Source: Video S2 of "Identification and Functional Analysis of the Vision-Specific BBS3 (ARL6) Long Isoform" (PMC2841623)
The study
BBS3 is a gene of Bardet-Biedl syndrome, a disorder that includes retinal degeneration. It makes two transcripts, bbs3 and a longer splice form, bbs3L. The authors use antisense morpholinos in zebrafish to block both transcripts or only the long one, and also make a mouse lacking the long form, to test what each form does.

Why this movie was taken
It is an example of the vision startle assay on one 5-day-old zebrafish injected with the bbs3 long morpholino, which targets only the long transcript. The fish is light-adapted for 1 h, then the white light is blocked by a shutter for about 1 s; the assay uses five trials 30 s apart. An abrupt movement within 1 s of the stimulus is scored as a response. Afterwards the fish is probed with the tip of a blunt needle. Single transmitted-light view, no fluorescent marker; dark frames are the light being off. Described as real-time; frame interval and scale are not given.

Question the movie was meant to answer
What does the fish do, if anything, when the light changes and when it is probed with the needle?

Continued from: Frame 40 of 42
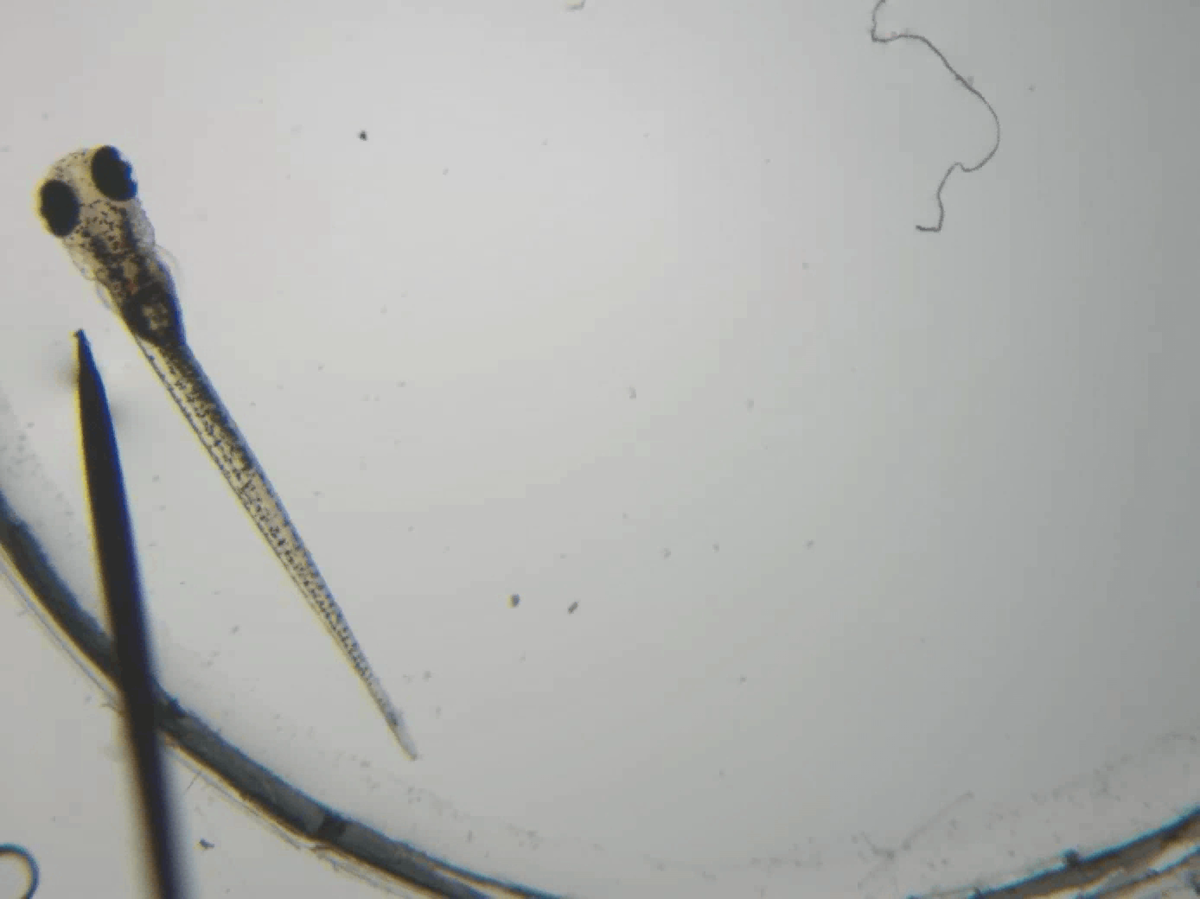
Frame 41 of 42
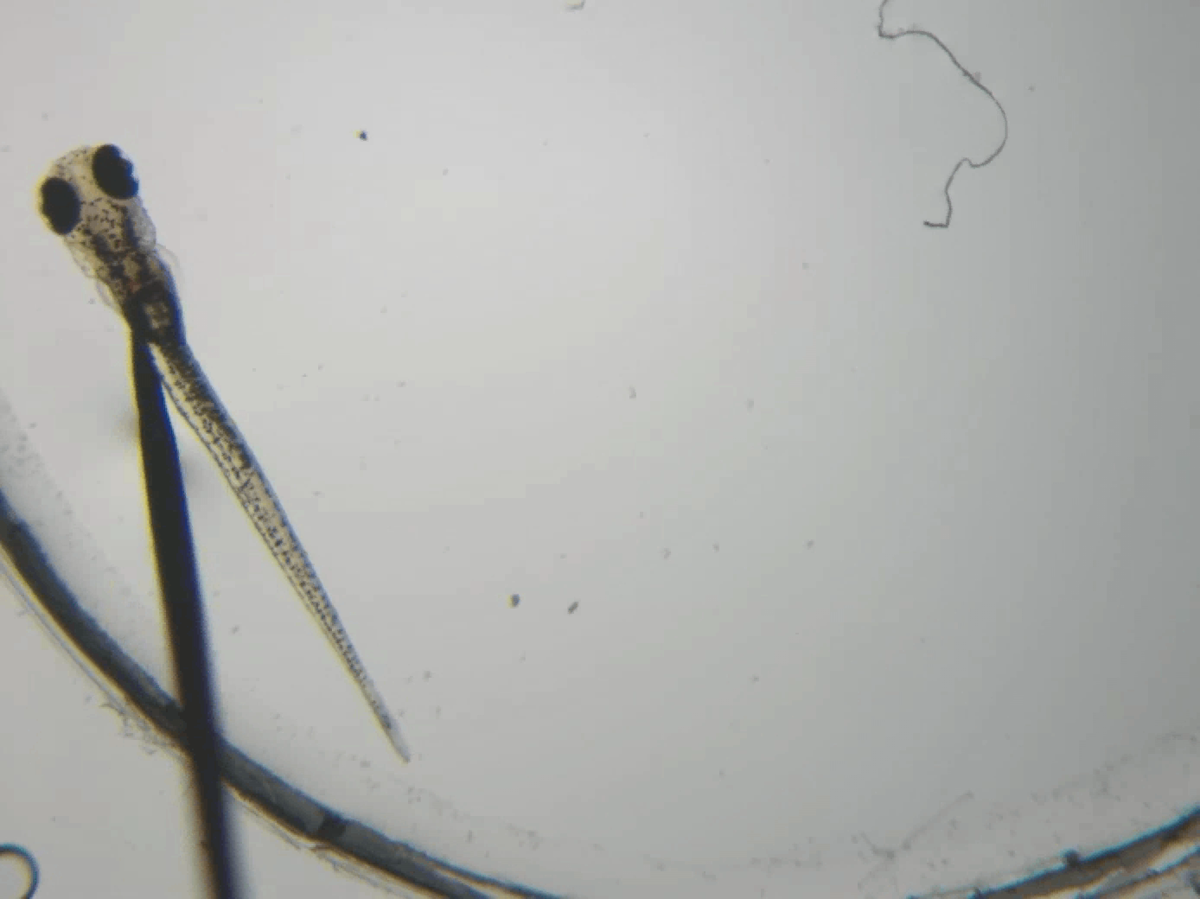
The needle has reached the larva's left flank beside the swim bladder, so the touch pathway is now probably being challenged for the first time. The tip overlaps the body edge with no visible gap, though from above it could still lie over the skin rather than press on it. Contact here would excite Rohon-Beard or early dorsal root ganglion neurons, whose endings cover the trunk, more than trigeminal neurons, which serve the head.

The trunk is still straight, with no C-bend. The tail tip has swung very slightly toward the fish's left while the head hardly moves; since the suspended thread also shifts, water flow or a gentle push explains this better than muscle contraction.

This is not yet a failed touch response. In other work, larvae begin an escape within milliseconds to tens of milliseconds of effective touch, so this frame may precede firm contact or fall within that delay. The lack of avoidance up to this point remains compatible with poor vision after bbs3L loss, but motor competence is still unproven.

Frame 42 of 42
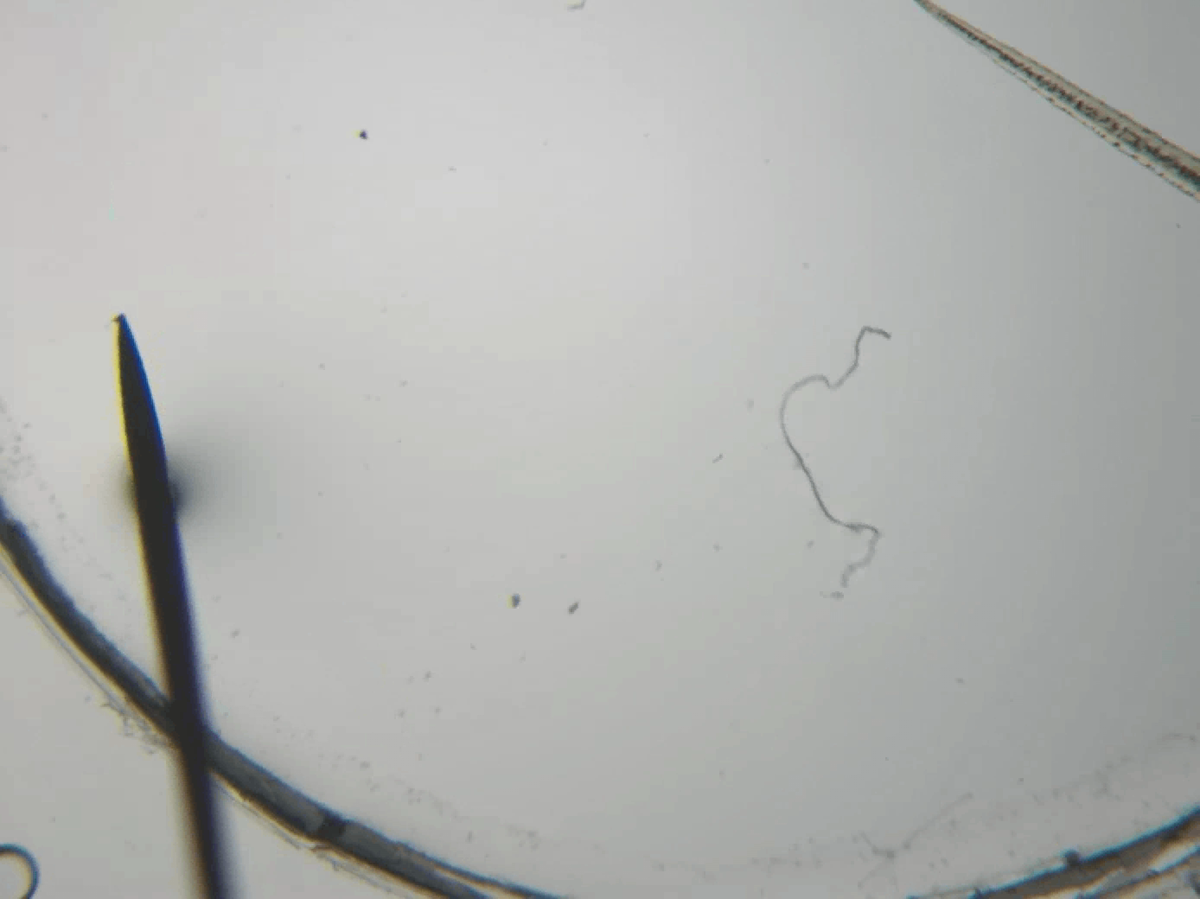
The larva has escaped: its escape circuit and trunk muscle work when it is touched. Only the tail and rear trunk remain in view, on the far side of the well, and the heading has turned by about 150 degrees. The needle tip hardly moved, so it cannot have carried the fish there. The suspended thread has been swept and reoriented, as vigorous swimming would do.

The C-bend and tail beats fell between frames. Probably spinal touch neurons on the left excited Mauthner and related reticulospinal neurons, whose crossed axons contract the right trunk and turn the fish away. The net turn fits this, though a longer path round the well is possible. The straight trunk now suggests a glide or rest.

This makes the general motor defect I kept open unlikely. The same fish gave no startle when the light went off and came back, yet swam away when touched, so the fault probably lies on the visual side, compatible with poor vision after bbs3L knockdown. One light trial in one fish could still be a chance miss, and behaviour alone cannot place the fault in photoreceptors.

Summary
A zebrafish larva can be startled by two routes that share much of the same motor machinery. Changing light acts through photoreceptors, retina and brain, while touch acts through somatosensory neurons; both recruit hindbrain reticulospinal neurons that contract the trunk. In other work BBS3 recruits the BBSome for ciliary trafficking, so photoreceptors are a plausible weak point when bbs3L is blocked.

The light was off in frames 21 to 24. If that lasted the stated second or so, each frame is about a quarter of a second. The larva rested before it, with one conjugate leftward eye turn by frame 15, and it came out of the dark in frame 25 in the same pose. It stayed still until frame 30, when its head and front trunk made a tiny movement that reversed by frame 31. Its eyes turned back to the right by frame 36. The needle appeared in frame 37, entered the well in frame 39 and reached the left flank in frame 41, with no active avoidance. By frame 42 the larva had crossed the well and turned by about 150 degrees. Touch neurons on the left probably recruited Mauthner and related neurons, but the bend itself fell between frames.

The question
When the light went off and returned, this larva gave no visible startle: it did not move away in the dark or in the first five lit frames. Darkness hides the fish, so a small twitch there could be missed. The wild-type example had the same four dark frames, but its fins were beating in the first lit frame and its body was bent double in the next. When touched by the needle, the morphant escaped vigorously between frames 41 and 42. The preserved touch escape argues against a general motor defect and favours a failure on the visual side. This is one light trial of one fish, and it does not locate the fault in photoreceptors.

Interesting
1. The eyes turned left together by about 20 to 25 degrees and held that angle, through the dark pulse, for some twenty frames before turning back. In other work, larvae in darkness drift back toward centre after a saccade (PMC5050213). The steady hold could mean that some vision stabilises gaze, or just a slow integrator; I am sure of the turns, unsure of this reading. Eye tracking in light, darkness and a rotating grating would separate these.

2. A tiny head and trunk movement came at frame 30, five frames after the light's return, while the suspended thread stayed put. It could be a fin or posture adjustment by chance, or a weak, late visual response; chance seems likelier. Filming many light-off trials at high speed with infrared light, so that the fish stays visible in the dark, would show whether such movements are locked to the light.

3. The larva ignored the approaching needle until contact (frames 37 to 41). This could mean poor vision or weak lateral-line drive, or simply a weak stimulus; my confidence is low. Looming shadows and water pulses, given separately to morphants, controls and bbs3L-rescued fish, would test this.

